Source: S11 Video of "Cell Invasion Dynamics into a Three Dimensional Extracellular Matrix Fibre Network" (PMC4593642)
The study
The authors build a computational model of how a cell and its filopodia move into a 3D network of matrix fibres, and compare it with live imaging of human umbilical vein endothelial cells (HUVECs) sprouting into collagen I gels in microfluidic devices.

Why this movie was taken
It is an experimental recording, not a simulation, made to observe filopodia and the surrounding fibres at the same time. A HUVEC expressing GFP (green, fills the cell) is in a collagen gel; collagen fibres (white/grey) are seen by reflected light, without a label. The medium contained VEGF and S1P. Single view from 3D confocal imaging, 60x; one image every 2 min, stated to cover 60 min. Scale bar 10 µm; a clock is printed under it and a coloured time bar is at lower right. The clock and time bar look the same in the first and last frames supplied, so the file may loop or return to its start. The gel pH for this movie is not stated.

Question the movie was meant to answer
What do the filopodia do over time, and what, if anything, happens to the collagen fibres around them?

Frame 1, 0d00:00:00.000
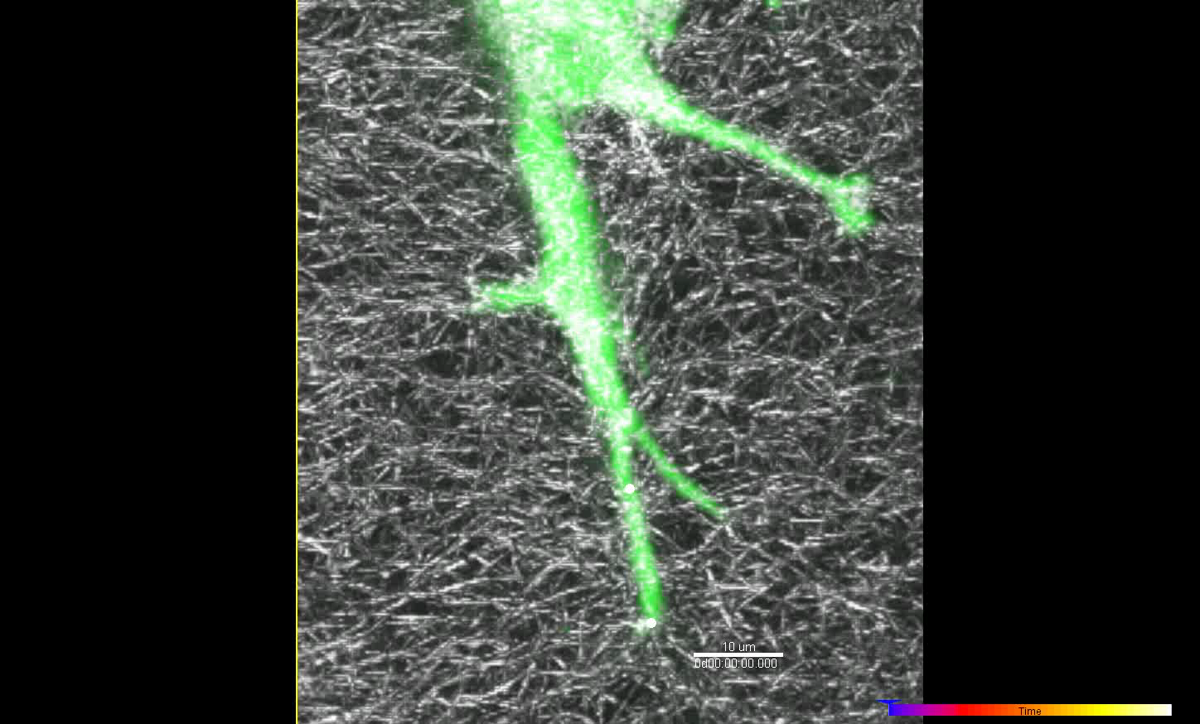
A HUVEC, an endothelial cell of the kind that lines vessels, is invading collagen I as it would when sprouting, and it has already extended several arms into the gel. VEGF and S1P are known to promote this behaviour: VEGF drives actin-rich protrusion, while S1P signalling affects adhesion and contractility. In other work, filopodia grow by actin polymerisation at their tips, grip collagen through integrins, and either retract or hold on while actin flow and myosin pull on the fibres. The recording asks whether these filopodia extend, branch or withdraw, and whether the collagen moves with them.

GFP fills a broad cell body that tapers into a trunk, and the whole arm reaches roughly 60 µm into the matrix. The trunk carries a short side branch and forks distally into two slender processes, while a separate arm of about 30 µm ends in a splayed tip, perhaps spread over several fibres. The collagen is a dense mesh with micron-scale pores. Fibres look denser in the crotch between the two arms and beside the trunk, possibly from earlier pulling, though gel assembly could also produce this, and reflection under-detects steeply tilted fibres. One frame cannot show which tips are growing, or whether any fibre is under tension.

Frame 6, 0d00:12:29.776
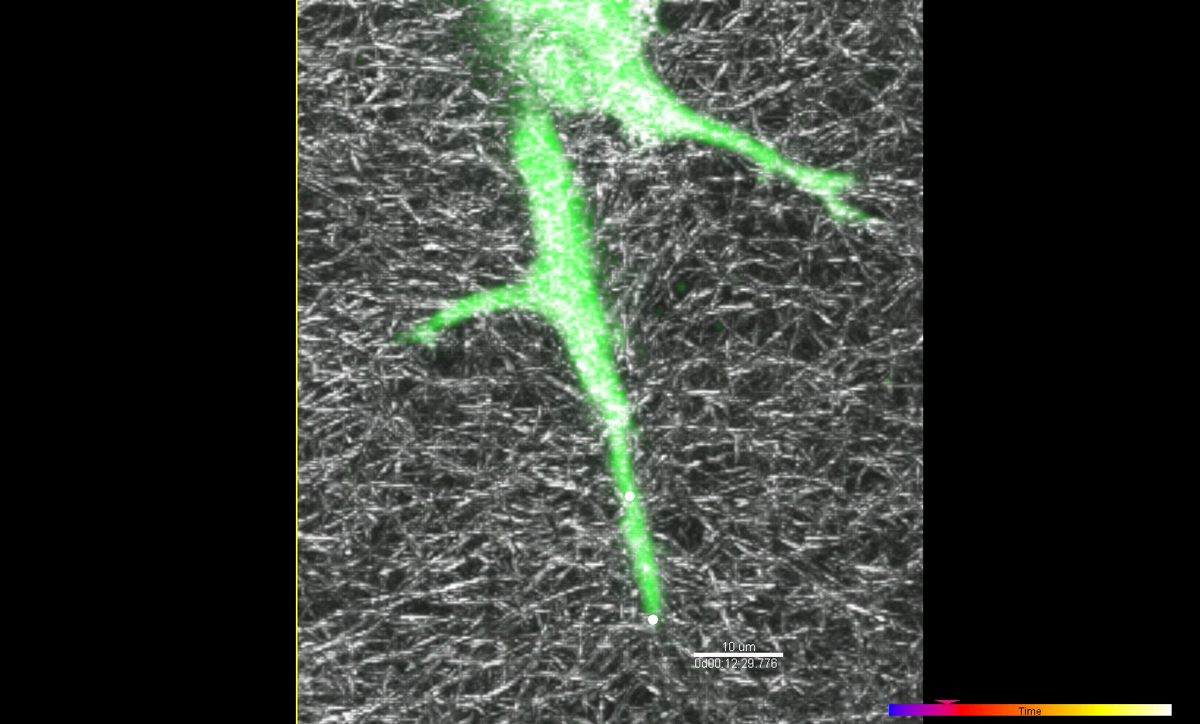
The cell is redistributing its protrusions, extending one flank of the trunk while giving up a distal branch, and its growing tips are pulling on collagen. The short side branch roughly doubles from about 8 to 15 µm, a net advance near 0.7 µm/min, and curves as it goes, perhaps steered by the fibres it meets. Its base broadens early and GFP-filled cytoplasm follows it outward, so sustained actin assembly is the likely driver.

Meanwhile the slender distal fork thins and shortens by 4 min and is no longer detectable by 8 min, most likely a retraction after weak adhesion, though it could have thinned below detection. The leading tip holds its position, suggesting stable anchorage. The separate arm's splayed tip resolves into two prongs, while its root swells into the fibre-dense crotch.

The pores keep their identity, but the fibres between them shift. Collagen ahead of the side branch creeps about 0.3–0.6 µm toward it as it grows, and some fibres beyond the separate arm come about 1 µm closer. Fibres around the lost fork's end slip outward by about 0.3 µm as it goes. Fibroblast protrusions are likewise known to pull collagen toward the cell body (PMC2764386), so these tips are probably gripping the matrix while they extend.

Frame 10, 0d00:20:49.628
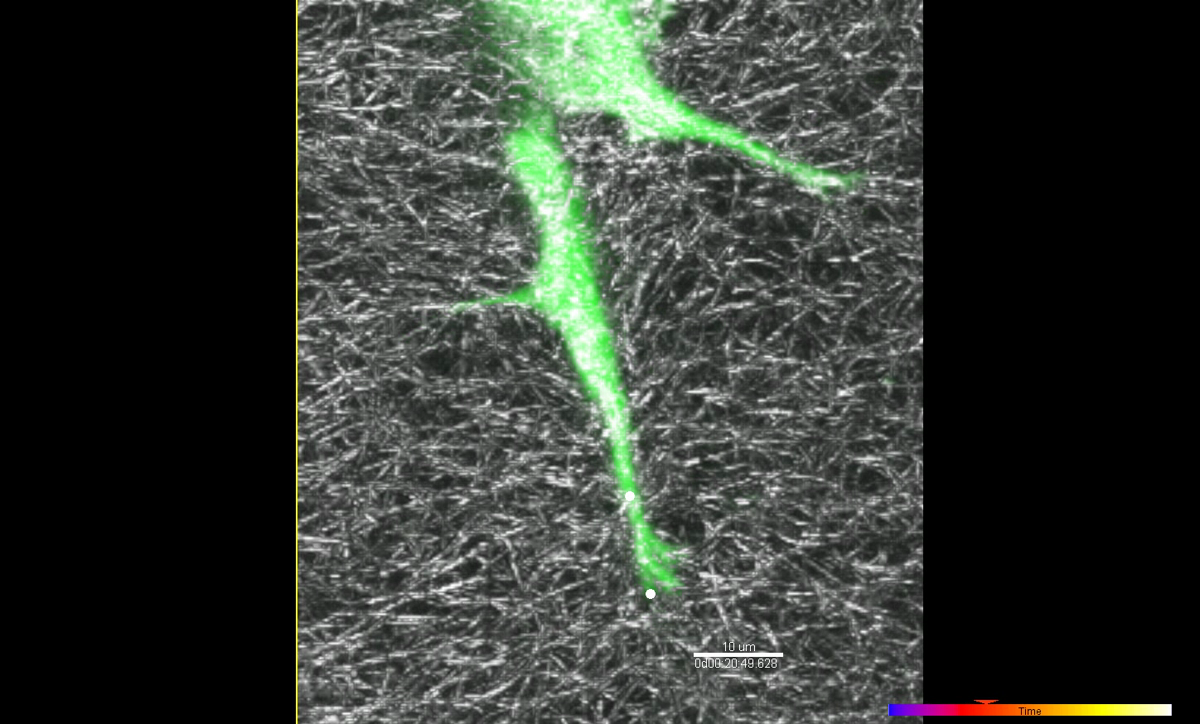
The cell has switched from extending to withdrawing its side branch, and is remodelling its leading end. The branch's outer half thins while still near full length at about 16:40, then the branch shrinks to a strand about 1 µm wide, shortens from roughly 16 to 10 µm by 20:50 and straightens. This is probably loss of actin support, followed by tip release and myosin-driven pull-in. On the separate arm, one prong is gone by 16:40 while the other stays.

The leading tip pulls back nearly 3 µm, so the stable anchorage I inferred earlier was only temporary. Meanwhile a lateral bud emerges behind it, beside an open pore, and by 20:50 the end splays into a short multi-pronged fan, perhaps probing for new fibre contacts as the old tip withdraws.

The collagen answers differently at the two sites. Fibres that had crept toward the side branch begin to slide back outward, about 0.3 µm by 20:50, so that tip is probably losing its grip. Fibres ahead of the leading tip instead follow it inward by about 0.25 µm up to 16:40, as if still attached while it withdraws. The pores themselves persist.

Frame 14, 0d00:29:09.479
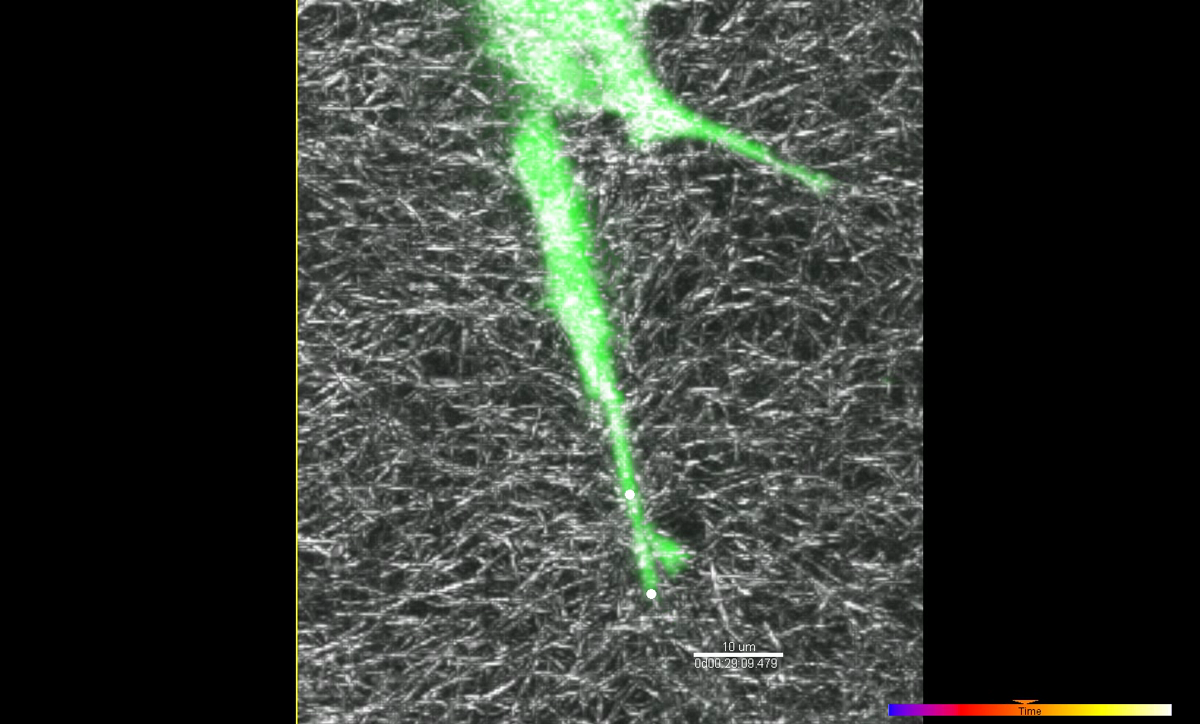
The cell is finishing one withdrawal while its leading end keeps trying new directions. The side branch collapses from roughly 10 µm to a 2–3 µm stub by about 25:00, near 1.8 µm/min, and leaves an almost smooth flank by 29:09. The cell has thus reclaimed the whole branch, supporting tip release followed by pull-in. The separate arm also thins, and its tip withdraws about 3–4 µm at a steadier pace.

At the leading end, the fan sends out a thin prong of about 3 µm by 25:00. By 29:09 that prong is gone, and a straight process lies in line with the trunk while the lateral lobe persists beside the pore. The prong may have retracted as another grew, or pivoted; this interval cannot separate them. The trunk's root also brightens where it joins the cell body, perhaps from returning cytoplasm or a shift in depth.

As the branch collapses, the fibres that lay ahead of it spring about another 0.3 µm outward in a fan away from its former tip, and then settle, some close to where they began. The collagen was therefore probably held under tension and recoiled elastically when the tip let go. The pores by the vanished branch and the leading end remain recognisable.

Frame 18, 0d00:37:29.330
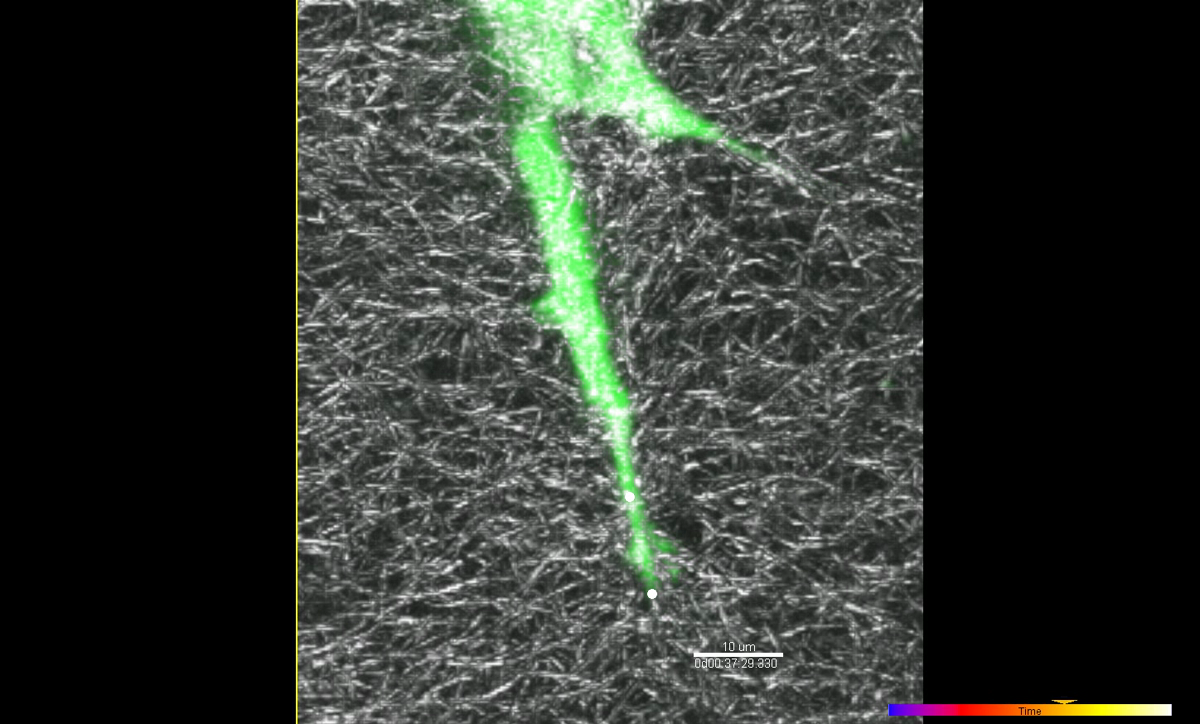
The cell is now draining its separate arm while restarting growth on the trunk's flank. The arm thins and dims toward its tip, losing about 2 µm of length by 33:19. It then loses about 6 µm of GFP-filled length by 37:29, while its base thickens, so cytoplasm probably flows back to the root. A strand too thin to detect may remain.

Beyond the withdrawn end, a tract of collagen fibres runs straight along the arm's former path. The arm may have pulled them into line, or they may have guided it. Between 33:19 and 37:29 the collagen around the withdrawing end starts to slide outward by about 0.3 µm, as fibres did when the side branch let go, so the arm was probably pulling on this tract and is now losing its hold.

A broad bud of 2–3 µm emerges near the lost side branch's site, so retraction did not shut that flank down; local adhesions or actin regulators may persist there. At the leading end, the lateral lobe shrinks into fine projections while the main tip stays nearly in place and the trunk fills slightly farther outward. The adjoining pore persists, again without obvious collagen dragging.

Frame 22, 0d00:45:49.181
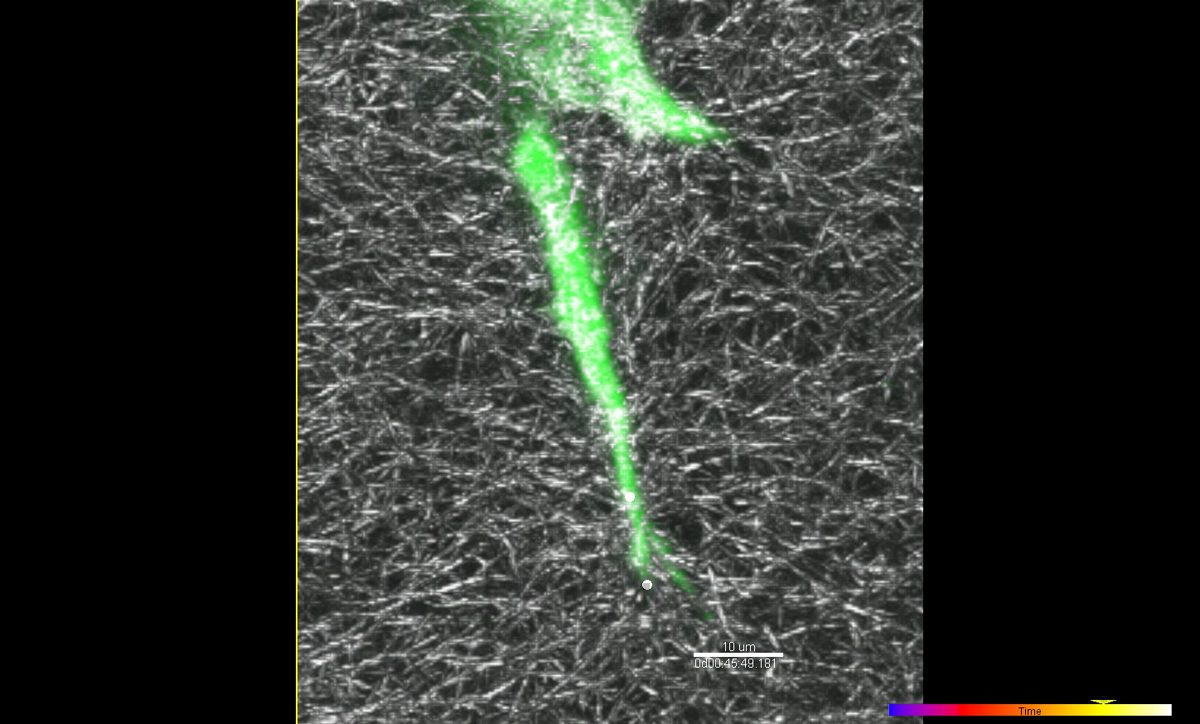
The cell lets go of its separate arm and then pushes the same region out again. By 41:39 the arm has snapped back about 12 µm to a blunt stub, near 3 µm/min and faster than the side branch's collapse. By 45:49 a broad, tapered lobe has regrown roughly 7 µm, probably by renewed actin assembly fed by the cytoplasm stored at its root.

The straight fibre tract beyond the arm disperses as the arm snaps back, and the surrounding collagen jumps outward, away from the cell, by about 0.6 µm and in places by about 1.2 µm. Fibres elsewhere barely move, and by 45:49 the jump has stopped. The arm had therefore probably held this collagen taut, and it recoiled when the adhesions gave way. Similar matrix recoil follows adhesion failure in fibroblasts on synthetic fibres (PMC6414652).

The flank bud shrinks without becoming a branch, and a brief bulge on the opposite flank subsides too. At the leading end, the main tip thins and withdraws about 1 µm while a fine, oblique filopodium extends some 5–6 µm past the persisting pore. The trunk's root dims, through thinning or a depth shift.

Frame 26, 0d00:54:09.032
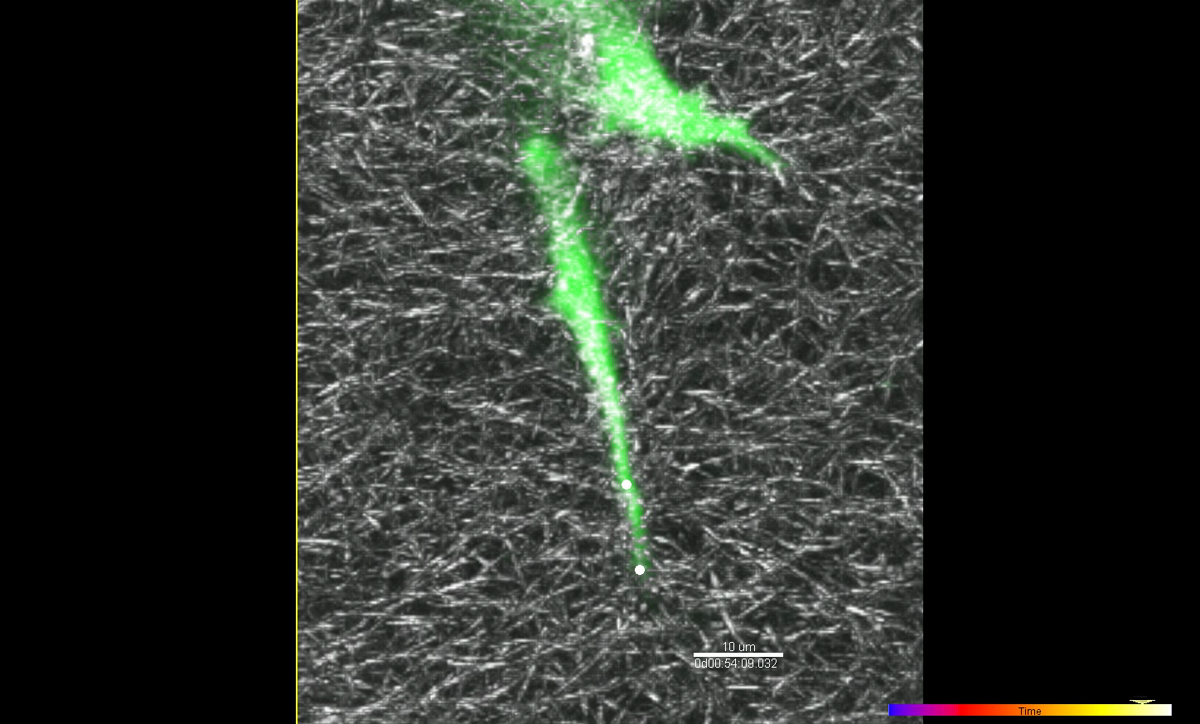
The cell is putting its growth back into the separate arm while its leading end gives way. The arm's tip holds for about 4 min as its root broadens and fills. By 54:09 a narrow process has extended about 6 µm, roughly 1.5 µm/min. Cytoplasm thus arrives before the tip advances, probably supplying renewed actin assembly. Fibres ahead of the arm move toward it by about 0.3 µm in each 4 min step, even while its tip is still, so the regrowing arm is probably pulling the collagen again.

At the leading end, the oblique filopodium is gone by 49:59, a brief probe that probably failed to anchor. The main tip withdraws another 1–2 µm and the distal trunk slims. Between 49:59 and 54:09 the collagen beyond this tip springs outward by about 0.7 µm, while fibres along the trunk shift about 0.25 µm toward the cell body. Opposite movements on the two sides do not fit sample drift; probably the distal anchorage gave way, freeing fibres stretched between tip and trunk. The pore beside the leading end survives, slightly displaced.

A small bud re-forms on the trunk's flank facing away from the arm. The trunk's root and neighbouring cell body dim, through cytoplasm transfer or a depth shift.

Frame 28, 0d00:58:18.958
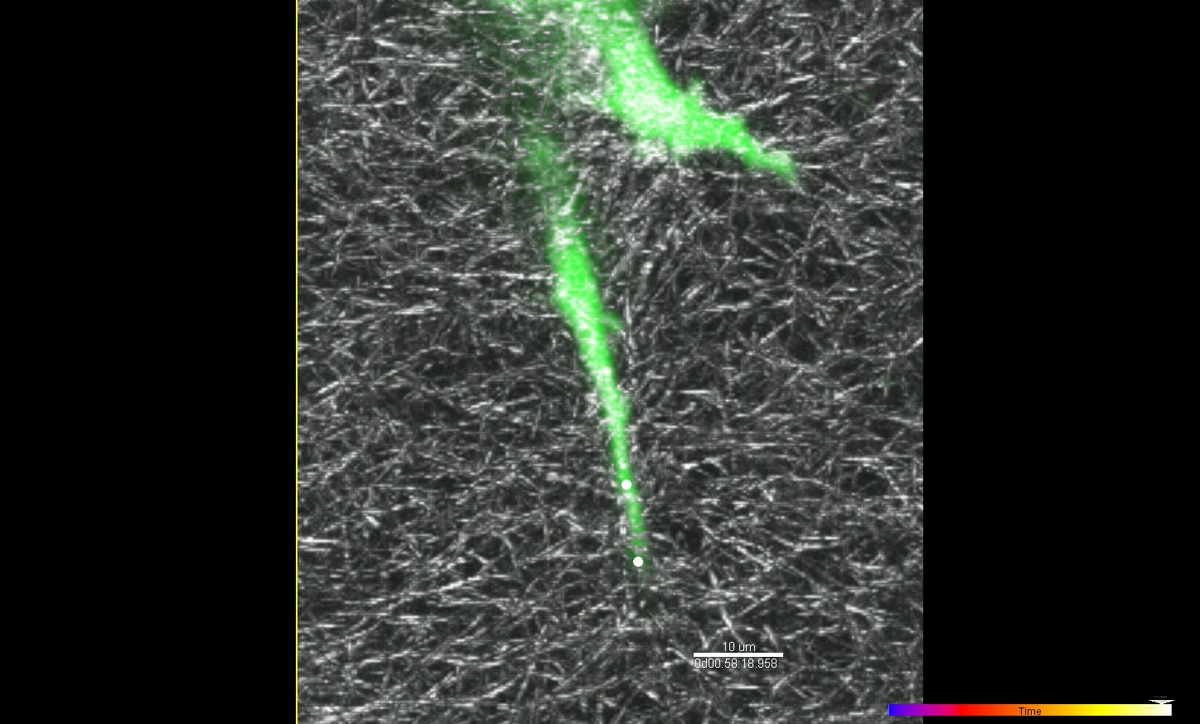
The cell is consolidating its regrown separate arm rather than racing it forward. The narrow process advances only about 1.5 µm, near 0.4 µm/min against 1.5 before, but fills into a thicker, blunt finger. Cytoplasm has thus caught up with the tip, while actin-driven advance has slowed. The collagen ahead is drawn toward the arm by another 0.3–0.5 µm, the strongest inward movement near this arm since it began to regrow. The arm is thus probably using new adhesions to pull, and the load may be part of why the tip has slowed. Bright fibres just ahead of the tip become less distinct as GFP reaches them; the cell may have covered, displaced or tilted them.

On the trunk, the bud facing away from the arm subsides, while a short, pointed projection of about 2 µm appears on the flank facing it. The leading tip loses roughly another 1 µm, and the trunk's root dims further, through thinning or a depth shift. Withdrawal there and filling of the arm together fit a shift of material between arms, though one focal view cannot prove transfer.

Fibres and pores farther away, and those around the leading end, stay within about 0.1 µm of their places, so the pulling is local to the arm.

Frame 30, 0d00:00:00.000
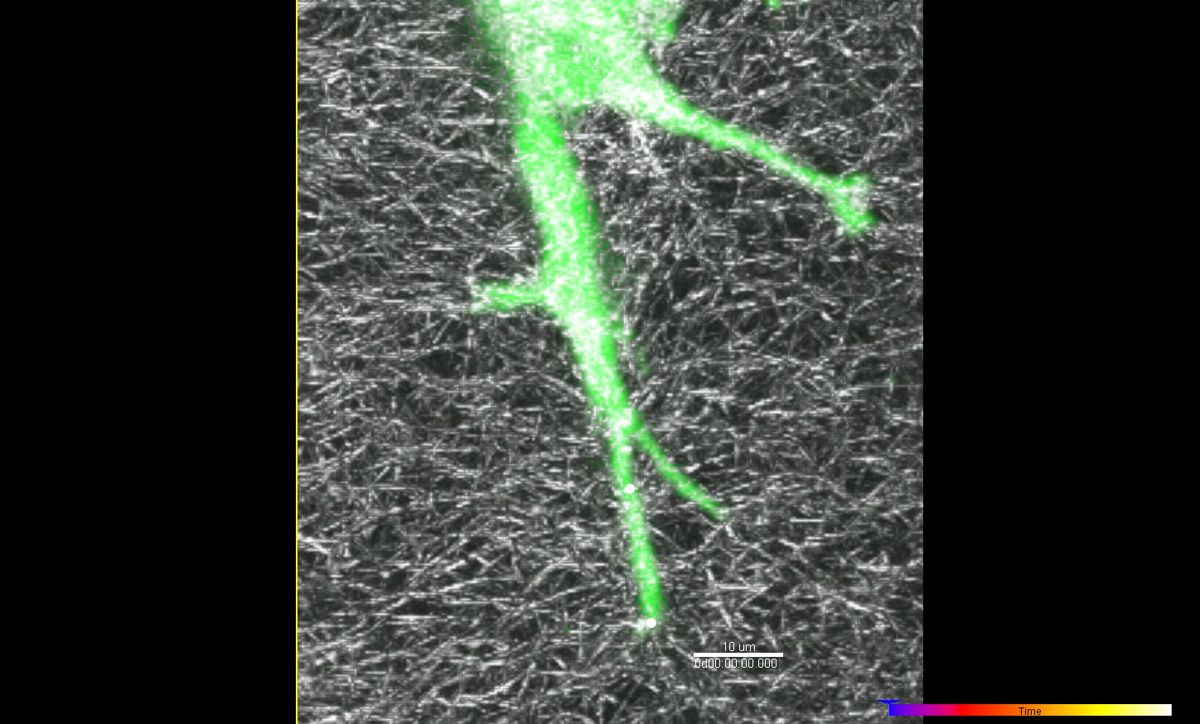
The cell has not regrown its arms: the clock returns to zero and the opening arrangement reappears at once, so the recording has looped and this jump is not a biological event. It does allow a start-to-end comparison.

Over 58 min the cell shows net retraction. It loses its side branch and slender distal fork, its leading tip ends about 7 µm farther back, and the separate arm finishes about 10 µm shorter despite regrowing, though with a much thicker base. The trunk also slims, and its root and the adjoining cell body dim, through cytoplasm redistribution or a depth shift. Repeated extension, filling, thinning and release thus look like exploratory probing in which anchorage holds for minutes and then fails, probably through actin assembly and contractile withdrawal.

The collagen carries a matching record. Fibres moved inward while tips held or advanced and sprang outward when the side branch, separate arm and leading end let go. At the end, collagen ahead of the lost side branch lies near its starting place, while fibres beyond the regrown arm are still drawn toward it. Dense collagen flanks the trunk at both times, so much of it predates the observed retractions. Depth changes could alter some fibre detail, and force remains unmeasured.

